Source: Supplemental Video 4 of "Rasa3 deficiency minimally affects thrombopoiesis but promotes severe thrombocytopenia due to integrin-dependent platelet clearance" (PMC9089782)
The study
Rasa3 is a negative regulator of the small GTPase Rap1, and Rasa3-mutant mice have very few, enlarged platelets. The authors ask how far platelet production by megakaryocytes and platelet clearance each account for this.

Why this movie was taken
It is part of an ex vivo test of proplatelet formation, the extension of platelet-forming processes by megakaryocytes. Marrow flushed from the femurs of Rasa3 hlb/hlb mice (hypomorphic, H794L missense mutation) was cut into pieces, stained with anti-GPIX-AF488 and placed on fibronectin-coated glass at 37°C. Supplemental Video 3 is the matching Rasa3 +/+ control. Green is GPIX, marking megakaryocytes and platelets; grey is the transmitted-light image (differential interference contrast in the methods, "brightfield" in the legend). There is one panel. Images were taken every 5 min; the printed clock runs from 00:00 to 08:30 (h:min). Scale bar 100 µm. No structure is labelled in the frames.

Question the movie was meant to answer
How do GPIX-labelled cells in Rasa3-mutant marrow explants behave over several hours, in position relative to the marrow pieces and in shape?

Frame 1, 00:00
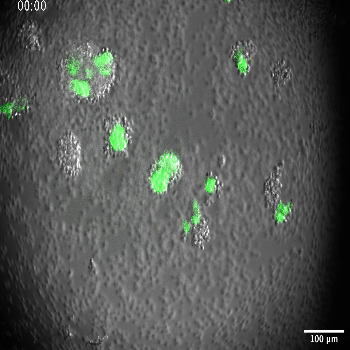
Mature megakaryocytes load the explanted marrow pieces here. These large polyploid cells make platelets by pushing long, microtubule-driven proplatelets out of the marrow. In life these enter sinusoids, where flow helps break them into platelets. GPIX, part of the GPIb-IX-V receptor, marks this lineage on its surface. Rap1-GTP switches integrins such as αIIbβ3 to their adhesive state, and Rasa3 normally restrains Rap1. With hypomorphic Rasa3, Rap1 is expected to be overactive, so contact with fibronectin, an integrin ligand, could change how megakaryocytes adhere, leave the marrow or extend processes. Whether it does is the test, to be read against the wild-type movie.

At the start, the GPIX-positive cells are mostly compact and still held in or at the edge of marrow fragments. The largest fragment, about 140 µm across, holds several separate patches, and the central one carries two touching rounded masses. Many patches measure 30–70 µm, so the larger ones are probably several megakaryocytes packed together. Some fragments lack GPIX, as do the small dispersed cells carpeting the glass, probably other blood cells shed from the marrow. One narrow patch protrudes from a fragment and a few outlines are ragged, but no long, beaded proplatelet is visible.

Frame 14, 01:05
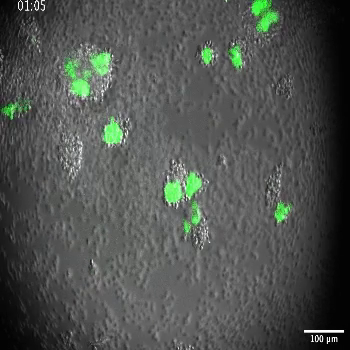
The marrow pieces are still settling, and some have not yet gripped the fibronectin, so most movement in this hour is transport of whole fragments rather than megakaryocyte migration. The central piece first rocks in place, then between 00:25 and 00:30 shifts about 50 µm and turns over, exposing a GPIX-negative portion and separating its two labelled masses. It comes to rest beside the fragment below and stays there, probably caught by adhesion or contact. The rounded piece nearer the large fragment shifts back and forth with its unlabelled cells.

A small labelled piece shuttles, then travels about 280 µm between 00:40 and 00:50, far too fast for crawling. By 00:55 it stops some 45 µm from an angular GPIX-positive patch and stays near it, so loose pieces can still settle. A larger piece with two masses drifts in from outside. The large fragment and several others stay put, consistent with attachment.

The labelled cells remain compact. Masses now at fragment edges could reflect rolling rather than exit from the marrow. One short nub appears, but the earlier narrow protrusion has not clearly lengthened, so proplatelet extension is not yet evident. This alone says nothing about the mutation.

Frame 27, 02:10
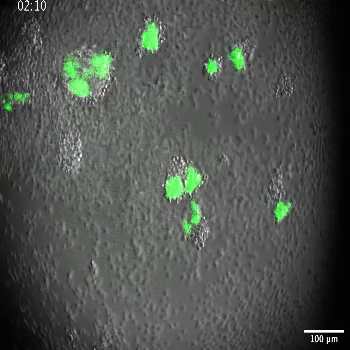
Loose marrow pieces still carry their megakaryocytes passively, while anchored pieces keep theirs almost in place. The rounded piece near the large fragment first rocks back and forth by up to 60 µm, then jumps about 160 µm between 01:35 and 01:40, over 30 µm/min. It passes the large fragment without sticking, moves little from 01:50 to 01:55, then steps 50–60 µm at a time and reverses by 02:10. Its unlabelled cells travel and turn with the GPIX-positive mass, so drift or rolling explains this better than megakaryocyte crawling. The piece with two masses leaves the field and reappears repeatedly at its edge. The small piece that settled near the angular patch shifts about 30 µm in one step at 01:30, then stays. Fibronectin contact has therefore not yet anchored every piece.

The anchored megakaryocytes stay compact. In the large fragment, the lower mass broadens slightly, which could be early spreading or a change of tilt. The small point on the rounded piece disappears as it turns, so it was not a lasting process. No clear proplatelet or megakaryocyte exit is visible after two hours.

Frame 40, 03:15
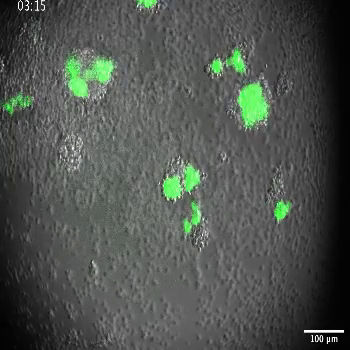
Adhesion now divides the explants into two groups: anchored pieces hold their megakaryocytes in place, while loose ones still carry theirs around. A large GPIX-rich piece, probably the one with two masses seen earlier, enters by 02:20. It touches or nearly touches the small labelled pair at 02:40, backs off about 90 µm, returns at 02:50–02:55 and retreats to the field edge by 03:05. It then comes back roughly 250 µm within ten minutes. Its labelled mass, about 75 by 115 µm, is probably several megakaryocytes. The rounded piece shuttles too, at times in the opposite direction, so stage drift cannot explain both; local fluid motion or rolling probably does. Brief proximity to anchored cells does not capture either piece.

The small labelled pair behaves differently. The gap between them narrows from about 30 to 10 µm, largely because the angular patch puts out a dim point toward its neighbour, while their centres approach by only about 12 µm. This could be early spreading or traction, although the smaller mass shifts together with its unlabelled cells. The other anchored megakaryocytes barely change, and no long, beaded proplatelet is visible.

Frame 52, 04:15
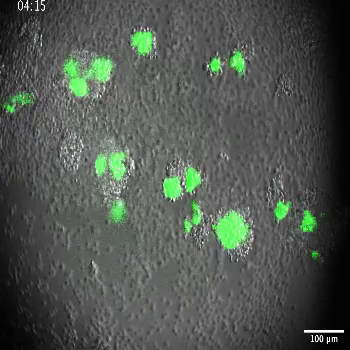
Loose marrow pieces still carry their megakaryocytes passively, even after four hours on fibronectin. The large GPIX-rich piece travels about 500 µm past the anchored cells by 03:55, then comes back nearly 200 µm to rest against the unlabelled end of the small curved piece. Its mass also changes from elongated to round, most simply because it turned. The rounded piece shuttles in and out of the field, while a fragment with three separate labelled masses arrives from outside. That fragment's lower mass is sharp at 04:00–04:05 but blurred by 04:15, which suggests it has tilted off the glass and is only partly attached, if at all. From 03:55 a diffuse piece with several ragged GPIX-positive patches and specks also tumbles in near the field edge. Its pattern differs in every frame, so its specks cannot be read as released platelets. Fluid motion or rolling still explains these reversing, whole-piece movements better than crawling.

The anchored megakaryocytes stay in place with nearly constant outlines. The small pair's gap reopens to about 20 µm and the angular patch loses its point toward its neighbour, which weakens my earlier suggestion of spreading or traction. No long, beaded proplatelet or clear exit from marrow is visible.

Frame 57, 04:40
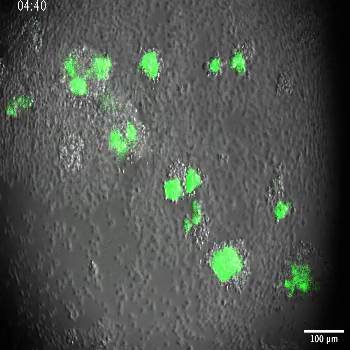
Contact with anchored tissue still does not capture the loose marrow pieces, so their megakaryocytes remain passengers. The large GPIX-rich piece stays beside the small curved piece for about 20 min, drifting only about 30 µm, then shifts roughly 70 µm away by 04:40. Its earlier rest was therefore not lasting adhesion. The three-mass fragment moves about 300 µm between 04:20 and 04:25 and turns, carrying its blurred mass from one end toward the other. It lies against the large anchored fragment at 04:30, then leaves. The rounded piece also jumps over 200 µm in 5 min and partly returns. Such speeds and reversals continue to favour fluid motion over crawling.

A ragged GPIX-positive piece re-enters at the far edge, but its blur and changing outline fit tumbling or poor focus better than proplatelets. The anchored megakaryocytes, including the small pair, keep their places and compact shapes. I see no long, beaded proplatelet or clear exit from marrow.

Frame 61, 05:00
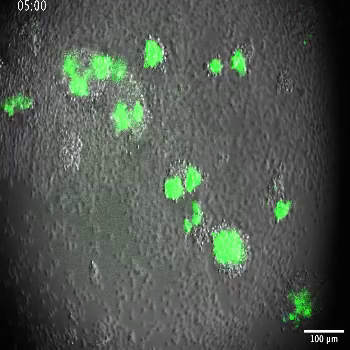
The loose marrow pieces keep carrying their megakaryocytes back and forth, and their linked movements suggest circulating fluid. In most 5-min steps, the three-mass fragment and rounded piece move one way while the large GPIX-rich and ragged pieces move the other. The three-mass fragment travels about 145 µm by 04:45, returns by 04:55, then brings its blurred mass against the large anchored fragment again. The large GPIX-rich piece reapproaches the curved piece as its unlabelled rim changes sides, so its squarer outline probably reflects turning, not spreading. Contact may be renewed in both places, but earlier contacts did not last.

The ragged piece looks more compact and sharper at 04:55, then ragged again after moving about 100 µm, supporting tumbling and changing focus over proplatelet extension. Tiny GPIX-positive specks near the field edge at 05:00 could be platelets or drifting fragments. Anchored megakaryocytes remain compact, with no long, beaded proplatelet or clear exit from marrow.

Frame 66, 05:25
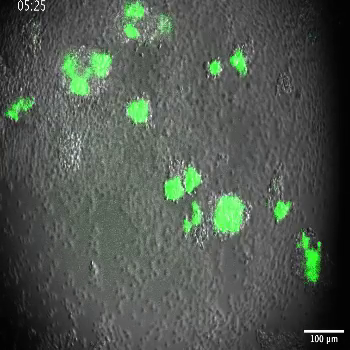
Megakaryocytes in the loose marrow pieces remain passengers, and renewed contact again fails to hold them. The three-mass fragment stays against the large anchored fragment for about 20 min while shifting and turning, then leaves by 05:25, its sharp pair and blurred mass rearranged by rotation. The large GPIX-rich piece wavers beside the curved piece, then moves about 95 µm in 5 min. Any adhesion there was too weak to resist probable fluid motion.

The rounded piece travels about 150 µm from 05:15 to 05:25, opposite to the three-mass fragment, so the pairing of movements I described at 05:00 does not hold; local eddies or rolling may explain this better than one steady circulation.

By 05:25, the ragged piece shows a sharp, elongated GPIX-positive mass with a narrow upper part. It appears within one step, alongside a shift of over 100 µm, favouring tumbling into focus over proplatelet growth. The angular patch of the small pair now bulges into a bright, rounded lobe facing its neighbour, possibly a local protrusion or a second cell. Other anchored megakaryocytes stay compact, without clear proplatelets or exit from marrow.

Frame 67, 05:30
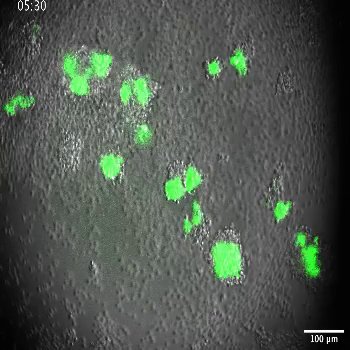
The loose marrow pieces are swept the same way together, carrying their megakaryocytes with them, which points to shared fluid motion acting on whatever fibronectin has not anchored. In 5 min the three-mass fragment travels about 200 µm, the rounded piece about 150 µm and the large GPIX-rich piece about 110 µm, far faster than a megakaryocyte could plausibly crawl. The anchored megakaryocytes barely move, so stage drift is excluded. These directions differ from the previous step for two of the three pieces, so the flow is probably unsteady.

The pieces turn as they travel. The fragment's blurred mass swings from its side to its leading end, and the large piece's unlabelled cells now cap one side of a squarer GPIX-positive mass, so rotation explains the new outlines better than spreading. The ragged piece shifts little, but its narrow upper part now looks like a separate rounded lobe, which weakens any reading of it as a growing proplatelet. The angular anchored patch keeps its rounded lobe toward its neighbour. No long, beaded proplatelet or clear exit from marrow is visible.

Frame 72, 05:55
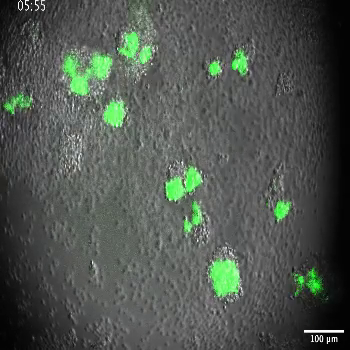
Fibronectin still has not anchored the loose marrow pieces, so their megakaryocytes keep travelling as passengers. The shared sweep I described at 05:30 was brief: the pieces soon move in different directions. The three-mass fragment moves about 85 µm toward the rounded piece and touches or nearly touches it at 05:40, then retreats about 160 µm in the next 5 min. By 05:55 its blurred mass lies at the opposite end from before, so the fragment has turned over or around. The rounded piece waits, then moves more than 200 µm between 05:45 and 05:50. The large GPIX-rich piece again approaches the curved piece and slides away, keeping its blocky outline.

The ragged piece dims and breaks into separate GPIX-positive patches within a rim of unlabelled cells. Its rearrangement between successive frames still favours tumbling through focus, although some shedding of GPIX-positive material cannot be excluded. The lobe on the angular anchored patch persists and moves: it is round at 05:35–05:40, slimmer and folded along the body at 05:45, and round again by 05:50. A flexible protrusion or a loosely attached cell could do this. Other anchored megakaryocytes hold their compact shapes, with no long, beaded proplatelet or clear exit from marrow nearly six hours in.

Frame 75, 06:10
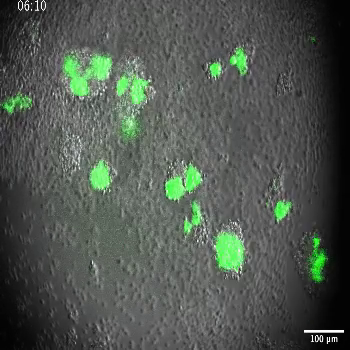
The loose marrow pieces keep turning as they are swept along, and this still exposes different faces of their megakaryocytes. Between 05:55 and 06:00 the three-mass fragment spins about half a turn, exchanging its sharp pair's positions and swinging the blurred mass to the other end. It then drifts and partly backs up beside the large anchored fragment. The rounded piece travels about 95 µm in that same step, then slows to 30–45 µm per step. A blunt point appears on it by 06:00 and persists without clearly lengthening, so it is probably an edge exposed by turning rather than a growing proplatelet.

The ragged piece regains its elongated GPIX-positive mass with a narrow upper part by 06:05, much as at 05:25. This return supports tumbling and weakens the shedding I considered at 05:55. The large GPIX-rich piece waits, then moves about 60 µm back toward the curved piece.

The lobe on the angular anchored patch slants toward its neighbour at 06:00 and rounds up again by 06:05–06:10, without closing the gap of about 25 µm. It could be a protrusion or an adjoining cell. Other anchored megakaryocytes stay compact, without long, beaded proplatelets or clear exit.

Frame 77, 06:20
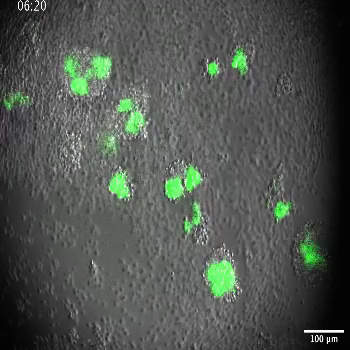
The loose marrow pieces keep tumbling in unsteady fluid motion, and new faces of their megakaryocytes come into view. All four shift in the same general direction by 06:15, but two reverse in the next step. The ragged piece moves about 95 µm and then more than 100 µm back, while the rounded piece moves about 85 µm and returns nearly 40 µm. The three-mass fragment leaves the large anchored fragment, turns, then almost stops. The large GPIX-rich piece instead moves further from the curved piece in both steps.

The blunt point on the rounded piece is gone by 06:15, so it was an edge exposed by turning, not a proplatelet. The ragged piece's narrow part is lost in blur as well. On the angular anchored patch, the lobe does not disappear: it narrows and folds along the body, pointing obliquely past the neighbour, so the gap widens to about 35 µm. It resembles its pose at 05:45, which suggests a flexible structure that swings.

One mass in the large anchored fragment and the patch at the field edge fade while their neighbours stay bright, probably through tilt or focus. Anchored megakaryocytes remain otherwise compact, with no long, beaded proplatelet or clear exit from marrow.

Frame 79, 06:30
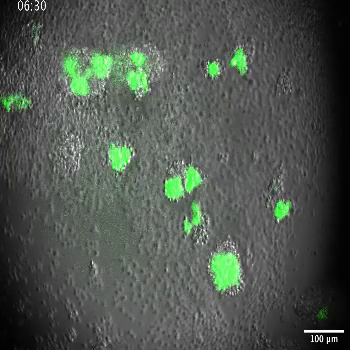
The loose marrow pieces remain unanchored, so their megakaryocytes still travel as passengers, now in an uneven sweep. The three-mass fragment and the rounded piece drift only about 20 µm in opposite directions by 06:25. They then move about 90 µm the same way in the next step, while the ragged piece travels about 90 and then 75 µm the other way. That opposition between distant pieces again points to locally varying fluid motion.

The three-mass fragment comes to rest against the large anchored fragment once more, turned so that its blurred mass lies between the two. Earlier contacts here did not last. The rounded piece looks notched at 06:25 but fuller at 06:30, so turning explains its outline better than a process growing.

The ragged piece's GPIX signal shrinks to a small patch near the dim field edge, probably through tumbling or poor focus. The faded anchored mass and edge patch brighten again, supporting tilt or focus rather than GPIX loss. The angular patch still carries its lobe, narrow and oblique at 06:25, then swinging outward at 06:30 as the gap shrinks back to about 25 µm. Other anchored megakaryocytes stay compact, with no long, beaded proplatelet or clear exit from marrow.

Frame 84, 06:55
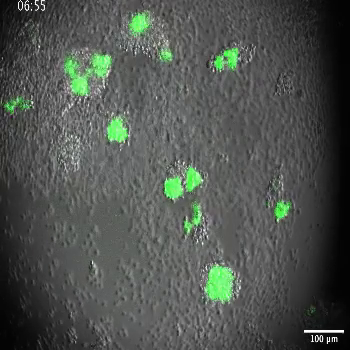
The angular megakaryocyte patch of the small anchored pair now makes the clearest active shape change so far, as the lobe it has carried for about an hour lengthens and narrows. At 06:35–06:40 the lobe juts toward its neighbour. By 06:45 it hangs about 30 µm off the body on a thin neck, with a swollen tip. By 06:50 it has swung round so that its tip nearly or fully bridges the gap. In the next 5 min both masses move roughly 15–20 µm toward each other and meet. Fluid should push both the same way, so the approach suggests contraction along an adhesive tether, though turning of the pieces could contribute. The thin neck and bulbous tip resemble an early proplatelet, but a thick adhesive protrusion or a loosely tethered neighbouring cell is also possible; it is short, unbeaded and lasts about 15 min.

Loose pieces remain passengers: the rounded one rests beside the large fragment at 06:45, moves off by 06:50, then travels about 250 µm in 5 min. The central piece shifts about 20 µm and returns, suggesting incomplete anchorage. Other anchored megakaryocytes stay compact.

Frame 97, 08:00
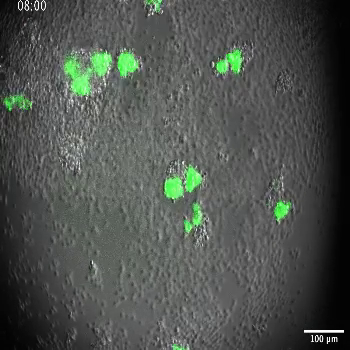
The angular megakaryocyte patch does not develop its bridge into a proplatelet. It and its neighbour stay together or nearly so for another hour, with no lengthening, beading or released fragment. A slim gap of about 5 µm opens at 07:05–07:10 and again at 07:35–07:40, closing each time, while the patch tilts but keeps its lobe toward the neighbour. The smaller mass looks rounder from 07:10. Reversals this fast point to rocking or turning pieces, so my 06:55 proposal of contraction along a tether was too confident. Yet the pair never returns to its earlier 25 µm separation, so lasting adhesive contact is likely.

The loose pieces are still carried by fluid. The large GPIX-rich piece travels about 180 µm toward the curved piece by 07:00, drifts back in steps, waits near the field edge from 07:35 to 07:55 and has probably left by 08:00. The upper fragment lingers near the large fragment, turns, then mostly leaves. The rounded piece shuttles, then comes to lie beside the large anchored fragment from about 07:45, where earlier contacts failed.

Other anchored megakaryocytes, including the central pair, hold their compact shapes, with no long, beaded proplatelet or clear exit from marrow after eight hours.

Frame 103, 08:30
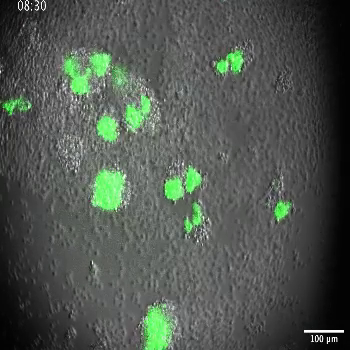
After 8.5 h on fibronectin, the megakaryocytes in this mutant marrow are still compact and held within their pieces, and the loose pieces still carry theirs passively. A blocky GPIX-rich piece, probably the one that left earlier, re-enters and travels about 200 µm between 08:05 and 08:10. It slows by 08:25, then backs up about 75 µm. A second elongated piece follows it in. The rounded piece leaves the large anchored fragment, so that contact failed too.

The three-mass fragment returns and turns by roughly three-quarters of a circle in 20 min. Its blurred mass swings around the sharp pair yet stays blurred, so the fragment probably spins over the glass while tilted, as fluid shear could cause.

The small pair stays close without a lengthening process, and I see no long, beaded proplatelet or clear megakaryocyte exit. Excess Rap1 activity could contribute, but incomplete attachment, explant conditions or the limited field could also explain this; only the wild-type comparison can tie it to Rasa3.

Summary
Megakaryocytes, marked by surface GPIX, normally make platelets by pushing microtubule-driven proplatelets out of marrow. Rasa3 restrains Rap1, which activates integrins such as αIIbβ3, so this mutant marrow might adhere abnormally.

At 00:00 the labelled masses, some probably groups of megakaryocytes, were compact and inside or at the edge of marrow pieces. Two loose pieces settled in the first hour: the central piece turned over by 00:30, and a small piece stopped beside the angular patch at 00:55. Anchored pieces then held their megakaryocytes nearly in place to 08:30. Loose ones travelled, often 100–250 µm in 5 min, reversing and rotating with their unlabelled cells. This points to fluid motion or rolling, not crawling. Several later touched anchored tissue for minutes (04:30, 05:00–05:20, 06:30), but none of these contacts held.

The clearest possible active change was a lobe on the angular patch. It appeared by 05:25, swung about, and became a 30 µm necked process by 06:45. The pair then met and stayed close to 08:30. No long, beaded proplatelet appeared.

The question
The movie answers this largely for its own field. GPIX-positive masses stay within or at the edge of their marrow pieces, with no clear exit, and later position changes mostly accompany whole-piece turning. Shapes stay compact, as 00:00, 04:15 and 08:30 show for anchored pieces; outline changes in loose pieces mostly reflect rotation or focus. In the matching wild-type movie, increasing numbers of labelled cells gather at and just beyond fragment rims from about 1 h, and many become irregular or elongated. That contrast fits poor release and proplatelet formation in the mutant. Earlier work on catalytically inactive Rasa3 found a trend to fewer megakaryocytes released from explants, slower movement and no proplatelets (PMC4072513). This is still one field per genotype, with different marrow pieces, and thin or out-of-focus proplatelets could be missed. Counts across explants are needed to assign the difference to Rasa3.

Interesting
1. The angular patch and its neighbour stayed close after the necked process appeared. This could be adhesion between megakaryocytes or an aborted proplatelet, but rocking may have contributed. My confidence is low. Faster 3D imaging of tubulin and actin, with integrin blockade, would separate these.

2. Two pieces settled in the first hour, yet later contacts failed, despite the expected Rap1 overactivity. Integrin activation may be insufficient, or shed cells may cover the fibronectin. I am confident of the contacts but not their cause. Attachment under controlled flow, on clean or precoated glass and with an αIIbβ3 blocker, would test this in both genotypes.

3. In the large anchored fragment, the labelled area rose by about 60% in the first 30 min, then fluctuated without a lasting rise, and patchy areas became three masses by about 02:10. Continued antibody binding probably explains the early rise, while rounding, settling or focus could explain the rest. My confidence is moderate. Confocal stacks with nuclear and membrane labels would distinguish these.

